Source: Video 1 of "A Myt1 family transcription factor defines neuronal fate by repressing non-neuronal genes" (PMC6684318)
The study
The authors examine the role of ZTF-11, the only C. elegans member of the Myt1 family of zinc finger transcription factors, in development. They tag the protein at its own gene, follow cell lineages, and remove or misexpress the gene.

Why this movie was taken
It is part of the basic description of where and when ZTF-11 is present in the embryo. One embryo is shown in a single panel. Green is ZTF-11::GFP, made from the endogenous gene; the tag caused no overt phenotype. Red is most likely the mCherry nuclear marker used to follow cells and their divisions; the caption does not state the colours. By the methods, embryos were mounted with polystyrene beads and imaged on a spinning disk confocal every 75 s, with 30 planes 1 µm apart; the caption does not confirm these settings for this file, or say whether frames are projections. No clock or scale bar is visible in the frames supplied.

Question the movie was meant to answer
When during embryonic development does ZTF-11::GFP appear, in which cells and where within them, and how does its level change over time?

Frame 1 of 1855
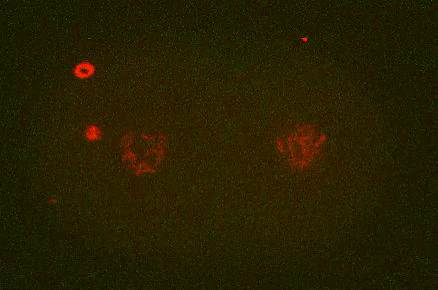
The *C. elegans* embryo builds its tissues through a nearly invariant lineage, so cells can be identified by their ancestry, position and division timing. Early divisions run largely on maternal products. Zygotic transcription then expands, and lineage-specific transcription factors commit cells to skin, gut, muscle or neurons. Vertebrate Myt1 proteins are known to support neuronal differentiation, partly by repressing other programmes. The endogenous ZTF-11::GFP fusion can show when the worm relative accumulates, in which cells, and whether it enters nuclei, while the probable mCherry nuclear marker tracks divisions.

The embryo is at its very beginning, with only two large nuclei, well separated along what is probably its long axis. Their chromatin forms coarse clumps and strands around darker gaps, consistent with early condensation before mitosis, although one frame cannot establish that. They are probably the AB and P1 nuclei of a two-cell embryo, but without visible membranes, pronuclei before they meet remain possible. The small, intense bodies beside one nucleus may include polar bodies, which would mark the anterior end, though some could be beads or debris.

ZTF-11::GFP is not detectable above the diffuse background in either nucleus, so there is no sign of a substantial maternal protein supply, although low levels could be missed.

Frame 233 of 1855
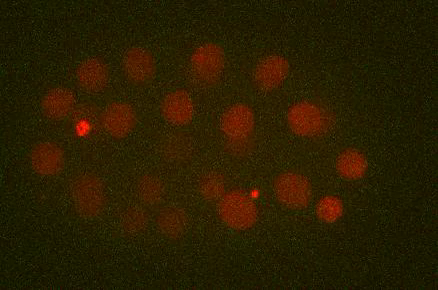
The embryo has cleaved rapidly from two cells to about two dozen, with no sign that ZTF-11 has switched on. Four nuclei first take the typical diamond arrangement, which settles the earlier doubt: the starting pair were AB and P1, not pronuclei. The lineages then fall out of step. AB descendants divide together in three further waves, roughly 60 frames apart, while what is probably EMS separates its chromosomes before the posterior P2. At the end two larger cells on the EMS side, probably the MS daughters, pass through metaphase and anaphase beside round AB interphase nuclei. This asynchrony reflects the unequal inheritance of cell-cycle regulators known from other work.

Nuclei shrink as cleavage divides a fixed cytoplasm. One small, bright posterior nucleus may be germline P4. A compact body moves from near the anterior surface to the interior and shrinks, probably the second polar body, which AB cells normally engulf (PMC11581207).

Lineage-specific transcription is known to be under way by this stage, but no nucleus shows ZTF-11::GFP above background, so these early fate decisions occur without detectable ZTF-11. Each recorded image lasts just over four file frames, so the 75 s interval would make this stretch about 68 min, a normal pace of cleavage.

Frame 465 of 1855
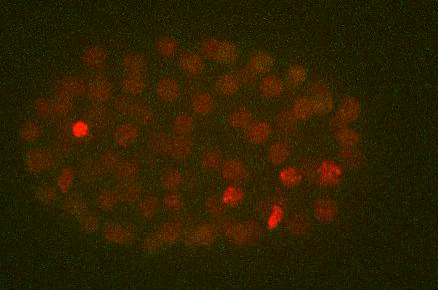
The embryo is multiplying its founder lineages in separate waves, and ZTF-11 may just be starting to appear. Most nuclei, probably AB descendants, line up their chromosomes together twice, doubling in number each time, while a handful of larger posterior and ventral nuclei, probably E, MS, C, D and P4 descendants, stay in interphase and divide between the waves in smaller groups. The small, bright posterior nucleus sits out both waves. It then condenses and divides alone into two equal, bright nuclei, as expected when slow-cycling P4 produces Z2 and Z3. Both daughters keep coarse chromatin strands. By now the embryo probably has roughly 100 smaller nuclei, with other nuclei condensing in the posterior ventral region, but these cannot be assigned confidently.

A few outer nuclei, along the edge opposite the dividing cells and at the near edge, now carry faint GFP with the nuclear marker. This hints at ZTF-11 entering nuclei in some lineages after many divisions, but it is close to background and needs to strengthen to be convincing. The dividing cells show none.

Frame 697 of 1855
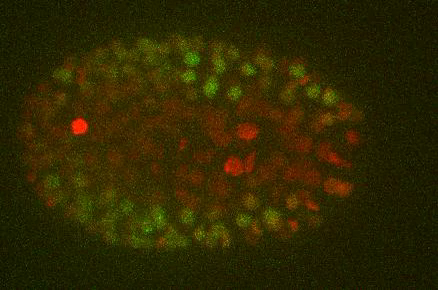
ZTF-11 is now clearly switched on, and its rise spans two cell cycles. The faint peripheral nuclear GFP noted earlier was real: it strengthens along both flanks after a near-synchronous division wave, probably of AB descendants. A second wave follows, after which some of the smaller nuclei brighten sharply, with GFP outshining the nuclear marker. Continued synthesis or longer retention could explain this. The fusion concentrates in interphase nuclei, as expected for a transcription factor, while condensed chromosomes in the same bands carry little, so it may leave chromatin during mitosis.

Neighbouring outer nuclei differ strongly, suggesting cell-specific regulation. Many are probably AB-derived ectoderm, perhaps neural precursors, but position alone cannot separate these from skin.

Most interior and posterior nuclei, where gut, mesoderm and germline cells are expected, lack clear GFP. Two bright central nuclei sit out the second wave and are probably Z2 and Z3, the quiescent daughters of P4.

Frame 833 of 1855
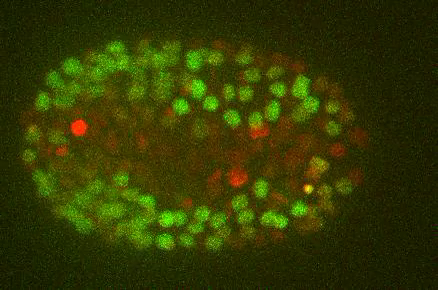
ZTF-11 continues to accumulate across broad populations of outer cells, probably AB-derived ectoderm rich in neural precursors. Early in the interval, neighbours that had lagged catch up, filling in two flanking bands and spreading around the anterior end. Few of these nuclei divide, so protein can build up through interphase. The sudden brightening midway is not a burst of synthesis: within a single image GFP jumps about 1.5-fold in bright and dim regions alike, and the background outside the embryo lifts while mCherry does not, so the imaging or display setting probably changed. Total embryo GFP climbs by about 15% on each side of that jump, and part of the wider pattern is weak nuclei becoming easier to see.

The flanking bands edge toward the midline, possibly neuroblasts moving over the ventral surface during late gastrulation, though the orientation is unproven. Some posterior peripheral nuclei still lack clear GFP, as do most interior ones. The probable Z2 and Z3 nuclei stay undivided and negative.

Small, dense bodies carrying both markers appear among positive cells. One persists near the posterior, too long for a mitotic figure, and is probably an early apoptotic corpse.

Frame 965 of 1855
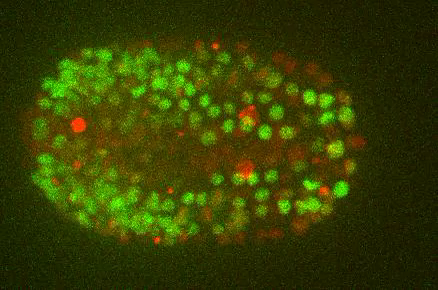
The ZTF-11-positive precursors go through another round of division, and their progeny recover the protein. The round is staggered rather than synchronous: posterior nuclei on both flanks divide one after another, leaving more numerous, smaller nuclei. The crowded anterior cells brighten by about 40% over the interval, suggesting continued synthesis.

In cells that can be followed, nuclear GFP first spreads into a dim cloud while the chromosomes align, with no bar of GFP standing out on the plate. GFP then returns as narrow bars on the separating daughter chromatin and brightens as these round up into nuclei. The bars are therefore forming daughters, not metaphase chromosomes that keep ZTF-11, which strengthens the earlier idea that the protein leaves chromatin in mitosis. Such quick recovery suggests that existing protein re-enters the daughters, although new synthesis may add to it. These divisions in worms often come close to neuronal differentiation.

The probable Z2 and Z3 remain undivided and negative, with positive neighbours merely overlapping them. Many posterior edge nuclei, possibly skin or muscle, also lack GFP.

The earlier posterior corpse disappears, while new mCherry-bright specks accumulate, probably further apoptotic corpses; some seem to lose GFP first, perhaps through acidification after engulfment.

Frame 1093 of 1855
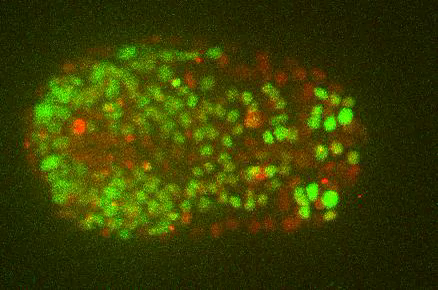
ZTF-11 levels now diverge: most precursors roughly hold theirs, while a few posterior cells become much brighter. The midbody nuclei become smaller and more numerous, yet their GFP falls only about 10% and the head's hardly changes. They look paler mainly because mCherry rises by about a quarter, so there is no clear shutdown yet and synthesis probably still offsets dilution.

The paired posterior clusters include large nuclei at or near the top of the display range, and at least one of them divides. Its GFP disperses into a wide cloud, then gathers into a large, intense daughter and a smaller, fainter one, so strong ZTF-11 is restored after mitosis, in unequal amounts. A central posterior cell divides at the same time. The clusters are probably tail neuron or rectal precursors, but lineage tracing would be needed.

The flanking bands gradually converge and nearly meet in the midbody, leaving wider gaps at both ends. This strengthens the idea of neuroblasts closing the ventral cleft. Along one flank, some positive nuclei look flattened into a thin line, probably cells stretching or seen edge-on.

The probable Z2 and Z3 remain undivided. The slight GFP over one late in the interval could be overlap, and posterior edge nuclei remain negative.

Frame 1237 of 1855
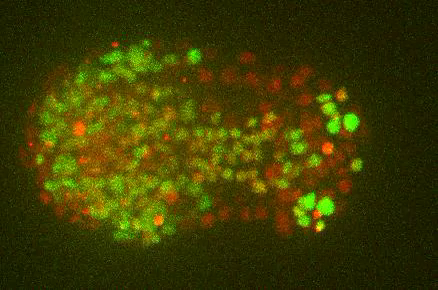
The ZTF-11-positive midbody cells complete their convergence, packing from two separated bands into one narrow midline strip. This is probably the future ventral nerve cord, whose precursors are known to meet and intercalate at the midline. The strip leaves wide lateral zones holding only ZTF-11-negative nuclei, some in single file along the flanks, probably skin or muscle.

GFP begins a slow decline, about 10% in both strip and head nuclei, with no obvious division wave. Its larger fall relative to mCherry comes mostly from mCherry, which rises by about a fifth. The absence of a division wave argues against dilution and favours reduced synthesis or faster turnover, though bleaching or depth could explain so small a drop. The two large-celled posterior clusters stay bright, so they keep making or retaining the protein.

Between those clusters, one positive cell probably dies: its nucleus condenses into a small body intense in both markers, then loses GFP within a few images while mCherry persists. This sequence directly supports the earlier corpse-acidification idea, since GFP is more acid-sensitive than mCherry.

The probable Z2 and Z3 become hard to distinguish beneath the converging cells.

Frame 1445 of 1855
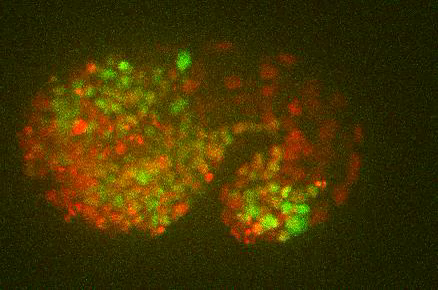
The embryo begins to take worm shape and bends ventrally toward the comma stage, folding the tail toward the head. A notch opens beside the midbody and deepens, and the ZTF-11-positive strip lies along its inner curve. This confirms that the strip is ventral and strengthens its identification as the nerve cord. The strip narrows to roughly a single file, through precursor intercalation and probably also because the embryo turns from ventral to side view. That turn, together with bending, would explain why the two posterior clusters draw together in the tail. In other work, epidermal actomyosin contraction drives elongation (PMC6027879), but the skin is not marked here.

ZTF-11 now falls clearly, by about 30% in head and cord nuclei while mCherry keeps rising, consistent with transient expression, although bleaching or depth may contribute. Some tail cells and one isolated cell at the dorsal head margin stay bright, so loss is cell-specific. Early in the interval the largest nucleus of one posterior cluster divides: its GFP spreads into a cloud, then returns to several compact, bright nuclei. These cells therefore regain high ZTF-11 after dividing.

A large ZTF-11-negative nucleus inside the bend may be gut or Z2/Z3. Small mCherry-bright bodies increase in the head and tail, probably corpses.

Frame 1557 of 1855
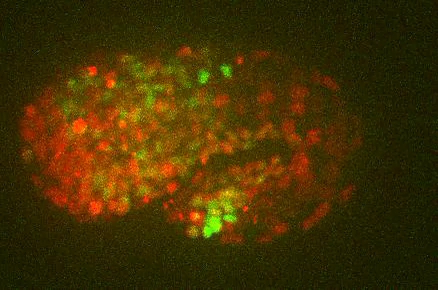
The embryo passes from comma toward about 1.5-fold stage: the tail advances forward beneath the head, and the ventral notch narrows into a slit lined on both sides by cord nuclei. Contraction of the unlabelled epidermis probably drives this.

A ZTF-11-positive cell at the dorsal head margin divides amid this shape change. Its compact nuclear GFP first fades and spreads over a wider area, as expected when the nuclear envelope opens, stays dispersed for about 25 frames, probably 7 to 8 min, then reappears in two small, bright nuclei. Both daughters therefore carry ZTF-11, though inheritance and new synthesis cannot be separated. This repeats the dispersal and return seen in earlier divisions. A large tail nucleus divides too: its GFP spreads, the cloud stretches, and a large and a smaller bright nucleus form.

ZTF-11 keeps falling relative to mCherry in the head and cord and in some tail cells, while a small tail group stays intense. High ZTF-11 is thus increasingly restricted to a few cells, at least four of them products of late divisions, which fits expression around terminal divisions.

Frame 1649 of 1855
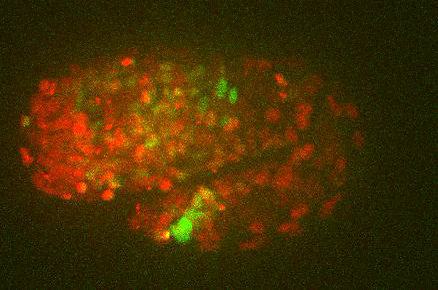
The embryo advances to about 1.5-fold: the tail reaches farther under the head and the ventral slit narrows as the body elongates. Late in the interval, the dorsal ZTF-11-positive daughters and nearby mCherry nuclei move inward together from the dorsal edge, while the tail shifts ventrally. The body has probably rolled. Muscle twitching is known to begin near this stage, but one shift cannot show contraction.

Before that roll, the two daughters draw closer together instead of dispersing. They also dim, suggesting that ZTF-11 is transient here too, although depth or bleaching may contribute. GFP falls further in the head and is almost lost from the cord. In the tail, the brightest nuclei merge into one patch, probably by overlapping, while weaker positive neighbours form a trail toward the slit.

Beside them, a round nucleus carrying both markers shrinks into a small, intense body, probably another dying cell; this one keeps some GFP, so any acidification is incomplete.

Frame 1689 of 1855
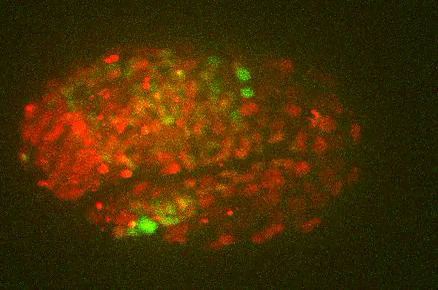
Muscle has probably begun to twitch as the embryo elongates from 1.5-fold toward 2-fold. Near the middle of the interval the body rolls abruptly: the intense tail patch splits into two separate bright nuclei across the tail and the dorsal daughters jump to the outer edge, and almost everything is back within one to two more images. A roll that appears and reverses in a few minutes fits muscle better than the slow epidermal contraction that probably drives elongation, although one event leaves passive rolling possible. The split also shows that overlap hides separate cells, probably left and right counterparts from the paired posterior clusters.

Over the whole interval the tail tip slides forward beneath the head, and the slit becomes a long, narrow cleft between two nearly parallel body halves. Weaker ZTF-11-positive tail cells, previously a steep trail toward the cleft, now lie more along the tail axis, so the tissue is realigning as the body lengthens.

After the roll the two dorsal daughters lie nearer the dorsal edge and slightly apart. They look as bright as before or brighter, so their earlier dimming was probably partly depth and is weak evidence for ZTF-11 loss. Elsewhere in the head, only scattered faint nuclear GFP remains.

The probable corpse beside the tail patch persists with both markers, while other small tail bodies carry only mCherry, consistent with different stages of clearance.

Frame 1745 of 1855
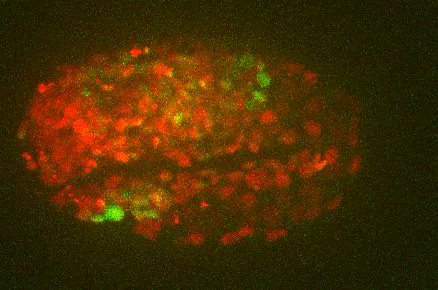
Muscle twitching looks more likely as the embryo reaches about 2-fold, because the body makes a second abrupt roll. Early to midway through the interval, the dorsal ZTF-11-positive daughters shift outward and the tail cells separate across the tail, then both return almost to their former arrangement by the next image or two. Repetition of such a quick, reversible roll fits early muscle contraction better than the slow epidermal contraction that probably drives elongation. Over the whole interval, the tail keeps sliding forward beneath the head.

The roll again splits the intense tail patch, into one bright nucleus beside the cleft and another on the outer side, supporting left and right counterparts descended from the paired posterior clusters and normally superimposed in side view. They hold ZTF-11 strongly, as do the dorsal daughters, while the head retains only scattered faint nuclei.

The corpse beside the patch gradually loses GFP while its mCherry persists, so the incomplete acidification noted earlier probably now advances, although overlap with the bright neighbour complicates this reading.

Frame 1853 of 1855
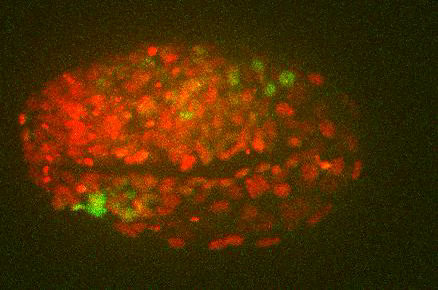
The embryo keeps elongating around 2-fold as the body slides past itself inside the eggshell. The dorsal ZTF-11-positive cells shift backward along the upper body half while the tail cells advance beneath the head, and the flattened ZTF-11-negative nuclei along the tail's outer edge move with them. This steady, opposite flow fits lengthening driven by the unmarked epidermis better than a whole-body roll, although twitching may add the smaller jitters. The outer nuclei, in single file, are probably skin or muscle.

ZTF-11 stays nuclear in its few remaining cells, and none visibly divides. The two dorsal daughters remain distinct, with weaker positive neighbours. They look somewhat fainter, but depth could explain this. The tail patch spreads into two lobes and then overlaps again, supporting at least two cells. One weak nucleus persists in the head, while the cord lacks clear signal.

Overall, the movie shows late zygotic onset, broad accumulation through several divisions and then cell-specific loss. Most positive cells are probably neural precursors; lineage tracing would have to confirm that.

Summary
The *C. elegans* embryo sets up its lineages without detectable ZTF-11, then loads the protein into the nuclei of many outer cells, probably AB-derived neural precursors, and clears it from most of them. AB and P1 (frame 1) and the next several rounds of cleavage show none. Probable P4 divides into Z2 and Z3 near frames 393–409; these stay undivided and show no clear ZTF-11 while they can be followed. Faint nuclear ZTF-11 appears by about frame 465, is unmistakable by 697, and fills both flanks and the anterior by 833. Positive cells then divide in a staggered round (about 849–957), and their progeny recover the protein.

From about 965 to 1237, positive midbody cells converge into a ventral strip, probably the future nerve cord. The embryo bends by about 1445, reaches about 1.5-fold by 1649 and about 2-fold by 1745, probably through contraction of the unlabelled epidermis; quick, reversible rolls near 1665 and 1709 suggest early twitching. By 1853, strong signal remains in tail cells, with weaker signal in a small dorsal group. Each recorded image lasts about 4.3 file frames, so if the 75 s interval applies, one frame is about 17.5 s and the movie spans about 9 h.

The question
The movie answers this largely. Onset is clear: ZTF-11::GFP is absent at frame 1, near background at 465, around the hundred-cell stage (about 135 min after the two-cell stage at 75 s per image), and definite by 697 (about 200 min). The protein is nuclear in interphase and disperses during mitosis. Its level rises gradually; an abrupt 1.5-fold jump between 765 and 769 also lifts the background and is probably an imaging change, so brightness cannot be compared across it. Total signal peaks near 1093, nuclear levels slip by only about 10% by 1237, and then fall by about 30% in head and cord by 1445 and further by 1649, while tail and dorsal cells retain the protein to 1853. The early fall relative to mCherry is mostly a rise in mCherry. Bleaching and depth make the size of the later fall uncertain, and saturation hides changes in the brightest tail cells, but bright neighbours show that loss is cell-specific.

Cell identity is not settled. Position and convergence suggest neural precursors, but neither individual cells nor ZTF-11's function can be established here.

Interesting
1. The posterior clusters keep strong ZTF-11 through further divisions. Large bright nuclei there divide near 1009–1049, 1253–1281 and 1445–1473, twice with clearly unequal products, and bright daughters form while the cord fades. ZTF-11 may have a longer role there, perhaps in rectal or tail neuron precursors. I am confident of the divisions and persistence, not the identity. Lineage tracing with rectal and neuronal markers, then late degradation of ZTF-11, would test this.

2. ZTF-11 leaves the nucleus at mitosis and returns promptly. It is dispersed while chromosomes align, then reappears as bars on separating daughter chromatin (877–901), and the same happens in a dorsal cell (1509–1549). Re-import of old protein would carry the programme through division; new synthesis could add to it. Confidence is high for dispersal and low for the source. Photoconverting the tagged protein before division would separate the two.

3. Some probable corpses lose GFP before mCherry (1181–1197, 1689–1745), consistent with acidification after engulfment. Confidence is moderate. Blocking engulfment (*ced-1*) or phagosome maturation should delay GFP loss; *ced-3* mutants should lack most of these bodies.

